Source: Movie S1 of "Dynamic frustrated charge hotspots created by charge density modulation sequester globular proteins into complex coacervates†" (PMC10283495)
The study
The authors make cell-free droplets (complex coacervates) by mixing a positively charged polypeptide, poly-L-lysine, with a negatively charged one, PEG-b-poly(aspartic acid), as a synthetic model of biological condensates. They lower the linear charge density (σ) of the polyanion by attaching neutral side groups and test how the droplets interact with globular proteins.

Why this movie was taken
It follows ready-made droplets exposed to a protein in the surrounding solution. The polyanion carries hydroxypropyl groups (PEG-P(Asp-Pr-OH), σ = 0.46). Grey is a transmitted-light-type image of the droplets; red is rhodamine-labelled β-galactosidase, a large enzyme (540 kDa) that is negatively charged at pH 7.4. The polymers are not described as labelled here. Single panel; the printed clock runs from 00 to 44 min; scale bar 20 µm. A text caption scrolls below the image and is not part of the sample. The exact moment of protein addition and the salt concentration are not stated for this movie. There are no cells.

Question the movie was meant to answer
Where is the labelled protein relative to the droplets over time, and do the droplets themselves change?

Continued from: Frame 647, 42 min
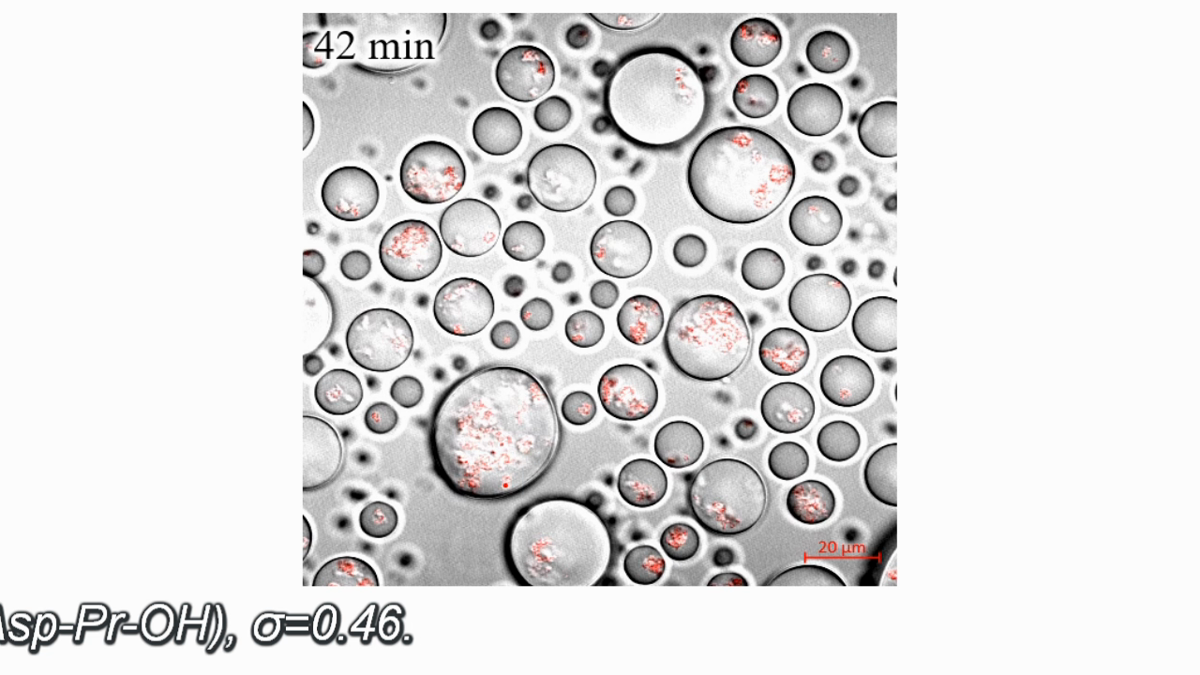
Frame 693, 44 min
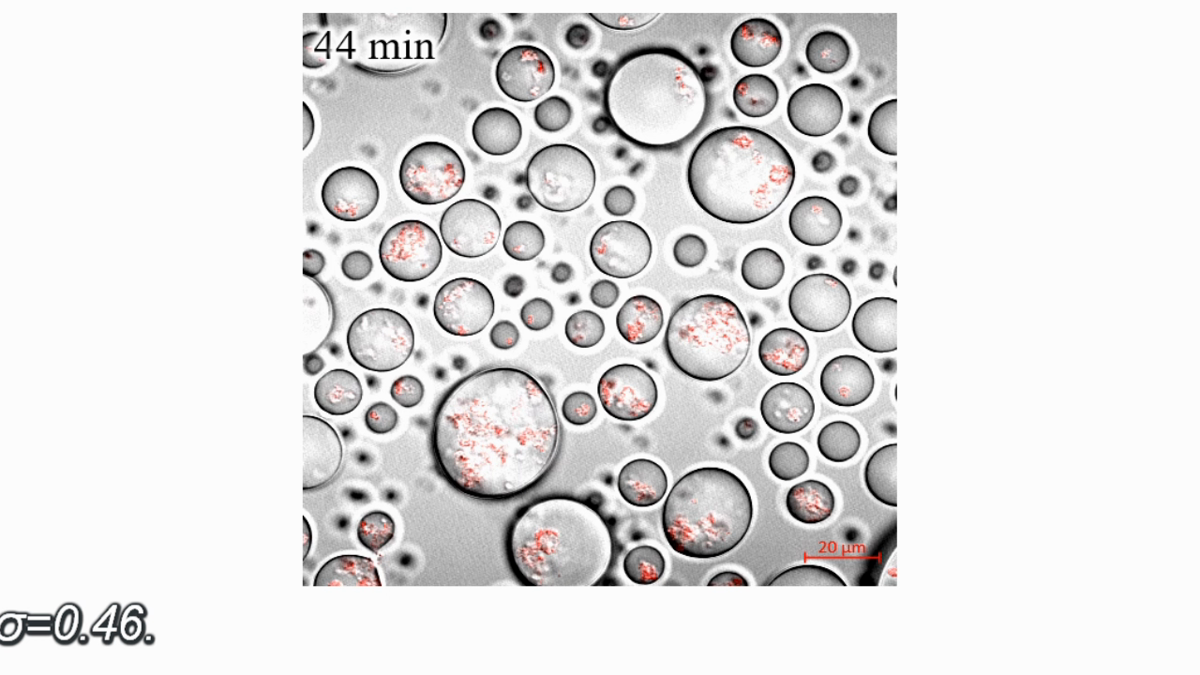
The droplets remain liquid to the end of the clock, still fusing and still catching β-galactosidase clumps. Between 43 and 44 min, a 19 µm droplet at lower right and two neighbours, about 12 and 9 µm, became one round droplet of about 23 µm, slightly more than their combined volume. Its label stays clustered on the lower left, beside where the smaller labelled parent lay.

At lower left, a labelled droplet was drawn into a teardrop pointing at a larger labelled one, whose outline now has a corner there. A thin, sparsely labelled strand spans the gap. Both droplets are probably wetting one clump, which pulls them together while resisting surface tension, as in the earlier bridged pair.

The largest droplet's lower-left edge is now smoother, so its unevenness was slow relaxation rather than permanent stiffening; its label has rearranged but remains granular. A clear small droplet nearby gained label by 43 min. Even after 44 min, there is no even filling, labelled rim or general dissolution.

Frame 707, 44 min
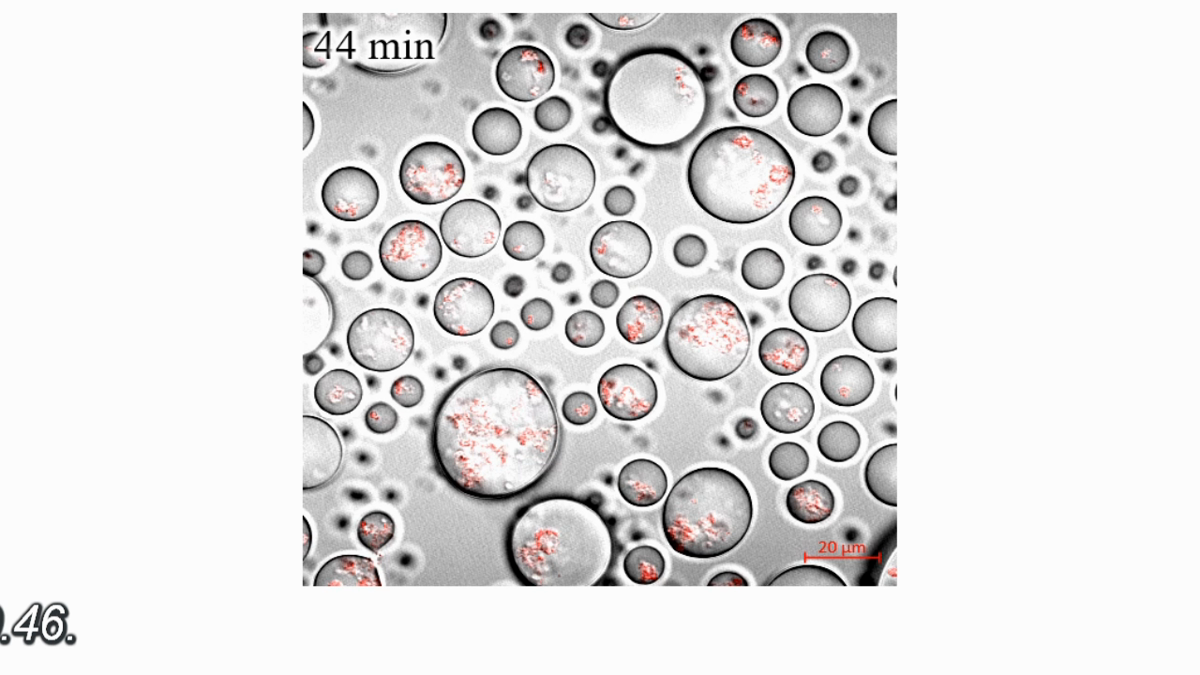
The droplets and their β-galactosidase clumps show no change, because this is the same 44 min image held while the caption scrolls on. No sample time has passed, so the stillness cannot be read as arrest or equilibrium. In particular, whether the teardrop droplet at lower left goes on to fuse with its larger neighbour across the labelled strand remains unseen.

The final state therefore stands as described: fluid polylysine–polyanion droplets, most of them round, with enzyme held inside many as granular, off-centre patches while others remain clear. That pattern still fits capture of aggregates, or of polylysine-rich complexes, better than even partitioning of dissolved enzyme. Rhodamine alone cannot show whether polylysine is in the clumps, since the polymers are not described as labelled.

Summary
Poly-L-lysine and the weakly charged polyanion form a polymer-rich liquid held together by reversible ion pairs. Surface tension keeps its droplets round and drives their fusion. Joined pairs became single spheres within about a minute at the start, and three droplets still merged between 43 and 44 min, so the polymer stayed fluid throughout. Sharp droplets of at least 6 µm first rose in number as more came into focus, then fell by roughly half from 04 to 44 min as they became larger.

Labelled β-galactosidase was absent from view at 00 min. Faint specks, probably enzyme, came with one large droplet at 02 min; a strong patch appeared in another at 06 min, several droplets carried label by 10 min, and many did by 20 min. Capture continued more slowly and in bursts to 44 min. Clumps seen in solution or protruding from droplets (13, 20, 23 and 38 min) were usually drawn in within one or two minutes, probably by wetting and engulfment. Fusion then gathered them into larger hosts. Inside, the label stayed granular and off-centre, suggesting aggregates or polylysine-rich complexes rather than freely dissolved enzyme.

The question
The movie answers this partly. β-Galactosidase moves from undetected (00 min) to concentrated patches within droplet outlines (10, 20, 34 and 44 min), without a labelled rim or even filling; some droplets show none. Docking at 20 min and engulfment by 21 min show entry most directly. The droplets coarsen by fusion and deform briefly around clumps, but neither dissolve nor visibly solidify. The contrast with BSA is instructive: in the companion movie of the same coacervate, BSA also reaches a few droplets first, but fills them smoothly and eventually fills nearly all.

A single plane cannot prove that every patch is inside rather than on the upper or lower surface. The rhodamine display reads zero between patches, so dilute, evenly spread enzyme would be invisible, and label is also hidden wherever the transmitted image is white. Without a protein-free control, coarsening cannot be attributed to the enzyme. Where the clumps form is unresolved, although β-galactosidase also appears as discrete particles between and within BSA-loaded droplets in the other companion movie.

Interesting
1. Enzyme clumps persist inside a flowing host: the droplet formed at 29 min keeps its label granular and on one side through 34 min. This could be a second, more solid phase. Staying on one side is weak evidence, since BSA needed about four minutes to cross a 13 µm droplet and a 540 kDa enzyme should be slower; lasting grain is stronger. I am fairly confident of the slow mixing, but not of its cause. Photobleaching recovery, with separately labelled polylysine and polyanion, would test mobility and composition.

2. Clumps bridge droplets: one linked the largest droplet to a neighbour before they fused by 40 min, and a strand joins two at 44 min. Clumps may promote contact yet delay rounding. I am moderately confident of bridging; fast three-dimensional imaging and enzyme-free controls would test its effect on fusion rate.

3. Bright granular material extends beyond the visible label in several droplets (20 and 34 min). Much of it may be labelled clump hidden by its own brightness: when the 21 min image was brighter, displayed label area fell by about 30% and returned a minute later. Enzyme-poor complex or small solution-filled cavities remain possible. The separate rhodamine channel would settle the first point; confocal stacks with labelled polymers and a solution dye would separate the others, and an activity assay could ask whether the trapped enzyme still works.

